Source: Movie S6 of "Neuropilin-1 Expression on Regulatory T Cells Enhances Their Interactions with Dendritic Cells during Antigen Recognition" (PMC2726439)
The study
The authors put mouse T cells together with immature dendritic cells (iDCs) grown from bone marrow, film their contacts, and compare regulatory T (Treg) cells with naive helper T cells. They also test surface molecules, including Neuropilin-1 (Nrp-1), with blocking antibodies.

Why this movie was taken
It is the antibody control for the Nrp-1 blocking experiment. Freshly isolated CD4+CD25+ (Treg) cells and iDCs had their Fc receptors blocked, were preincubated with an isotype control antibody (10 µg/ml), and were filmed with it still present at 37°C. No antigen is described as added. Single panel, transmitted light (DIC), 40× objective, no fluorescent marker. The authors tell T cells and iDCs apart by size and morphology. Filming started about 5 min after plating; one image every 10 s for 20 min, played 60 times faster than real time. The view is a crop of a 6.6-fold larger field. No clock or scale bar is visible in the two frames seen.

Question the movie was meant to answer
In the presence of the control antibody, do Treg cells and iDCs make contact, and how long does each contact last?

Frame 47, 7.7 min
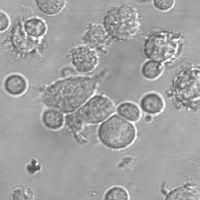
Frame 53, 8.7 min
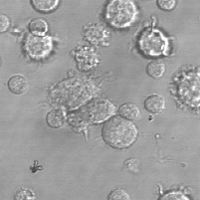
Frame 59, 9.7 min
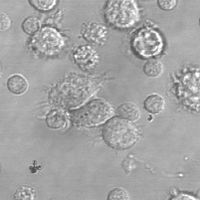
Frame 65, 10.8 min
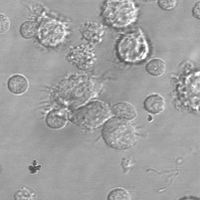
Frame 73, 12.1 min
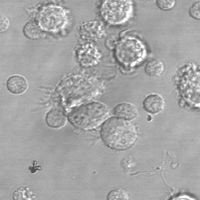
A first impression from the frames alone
A long, branched, beaded thread appears and travels across the cell-free area. Seen: from about 7.7 to 8.6 min a very thin, flexible, forked thread with small bead-like swellings appears near the bottom iDC. It changes shape between frames, spans from the small flake at 9.6 min, seems to reach the iDC edge near 10.3 and 12.4 min, and similar thread-like material lies as loops farther left at 17 to 20 min. None of the notes explains it. Inference: it could be a shed dendrite or retraction fibre with vesicles, a beaded apoptotic process, extracellular DNA or a loose fibre. The bottom iDC showed long spikes at the edge of the view just before it appeared, which makes shedding possible. If it is membrane, iDCs may leave material that other cells could sample. Whether it is one thread throughout is uncertain.

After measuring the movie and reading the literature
Branched, beaded thread drifts into view
In one of six movies a loose, forked, bead-tipped thread, possibly cell debris, comes into view at the edge, flexes freely, overlaps a dendritic cell and is later seen as two pieces; what it is made of and which cell it came from were not tested.

What decides the thread's identity was not tested: there is no membrane, annexin, DNA or platelet label, no uncropped field and no cell-free control. Its origin and make-up therefore stay open. What is seen is one free, forked, bead-tipped thread, or a tangle of two, in one of six movies.

It is really there. Contrast in the cell-free window passes a threshold set beforehand in 24 of 30 frames at 47-76, against 2 of 15 before. Farther left the count is 0 of 49 until frame 95 and 10 of 12 at 96-107, as one piece passes. By eye a faint line shows at the right margin at 45-46 and reaches inward by 48, but the margin measurement did not confirm the entry (0 of 30). Its longest strand is 51-55 px, about 17-18 µm on an assumed scale.

It behaves like a loose object. In seven frames two arms keep similar lengths while their angle swings between 52 and 111 degrees. One tip wanders with straightness 0.30. Tip beads have opposite contrast in the same frame in 4 of 8 frames, which suggests different depths; in the other 4 they agree. Loose beads give no clear current. The piece at the left after frame 100 has different arm lengths from the earlier fork, which counts against one unchanged thread.

The first reader's preferred source, the bottom dendritic cell, is unlikely but not closed. By eye the thread is at the margin above that cell while the cell keeps its spikes; overlap comes only at 72-78, in projection. Uptake is not shown.

None of the five other movies shows such a thread by eye in sampled frames; the automatic search failed its control. One cell in mmc2 carries an attached bead chain with fine ends, and mmc6 has two stiff rods. Neither is the same.

The source paper shows attached extensions that grab T cells (Fig. 4E-F); Figures 1, 2, 4 and 7 and the supplement text show no free thread. The nearest known structure I opened is the beaded apoptopodium of dying monocytes; free preplatelets are a second candidate. What is left as new is only an unlabelled possible sighting in this culture. I take it as cell debris, about 55%, with no shown bearing on the antibody control.

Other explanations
(1) Shed by the bottom iDC in view, as the first reader suggested: about 8%. For: near, spiky. Against: by eye the thread is at the right margin, above the cell, at 45-48 while both spikes persist; overlap only at 72-78. Not closed, because the part of that iDC outside the crop is unseen and the margin measurement is uninformative. (2) Free proplatelet/preplatelet from bone-marrow culture or spleen: about 18%. For: branches, beads, bulb tips; no megakaryocyte marker in the depletion lists read. Against: looks thin (size rests on an assumed scale); no thrombopoietin listed; no megakaryocyte recognised. Platelet label not available. (3) Non-cellular fibre or microbial filament: about 10%; fork, flexibility and tip beads speak against, no label excludes it. (4) DNA strand: about 6%; bare DNA should not show as tubes with refractile tip beads (general knowledge), DNA with debris could. (5) Imaging artefact: below 3%; seen through tens of frames, moves while debris stays still, no repeated frames.

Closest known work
Nearest opened: PMC4490561 (passages), beaded apoptopodia of dying monocytes by DIC. Same: thin strand, small beads, larger tip bead, breaks into sections. Differs: origin witnessed and annexin V shown there; human cells. Left as new: only a possible sighting in a mouse iDC-T cell culture, unlabelled and of unknown origin. Also opened: PMC7614665 (passages), free beads-on-a-string preplatelets identified by CD41/vWF, some several hundred µm long, in Crlf3-null mouse blood and earlier in culture. Abstracts only: PMC9023195 and PMC10397319 (migrasomes at tips and branch points of retraction fibres); PMC7014225 (neutrophil cytonemes).

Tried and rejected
Ridge detector across six movies: failed its control, firing in nearly every frame; an earlier version printed nothing. Entry dated by margin contrast: failed twice (0/30). Loose beads as a flow gauge: -0.79±0.40 px/frame at 45-80 and -1.10±0.71 later, not clearly different from zero, possibly contaminated by the thread's own tip beads, so no current is claimed. Constant arm length throughout: rejected, as it holds in 7 frames (64-76) but not in 3 later ones. Debris centroid spoiled by a passing cell, replaced by registration. T cell area segmentation failed, replaced by ring fit. Uptake by the iDC at 80-86: not claimed, as the loop may be its own ruffle.

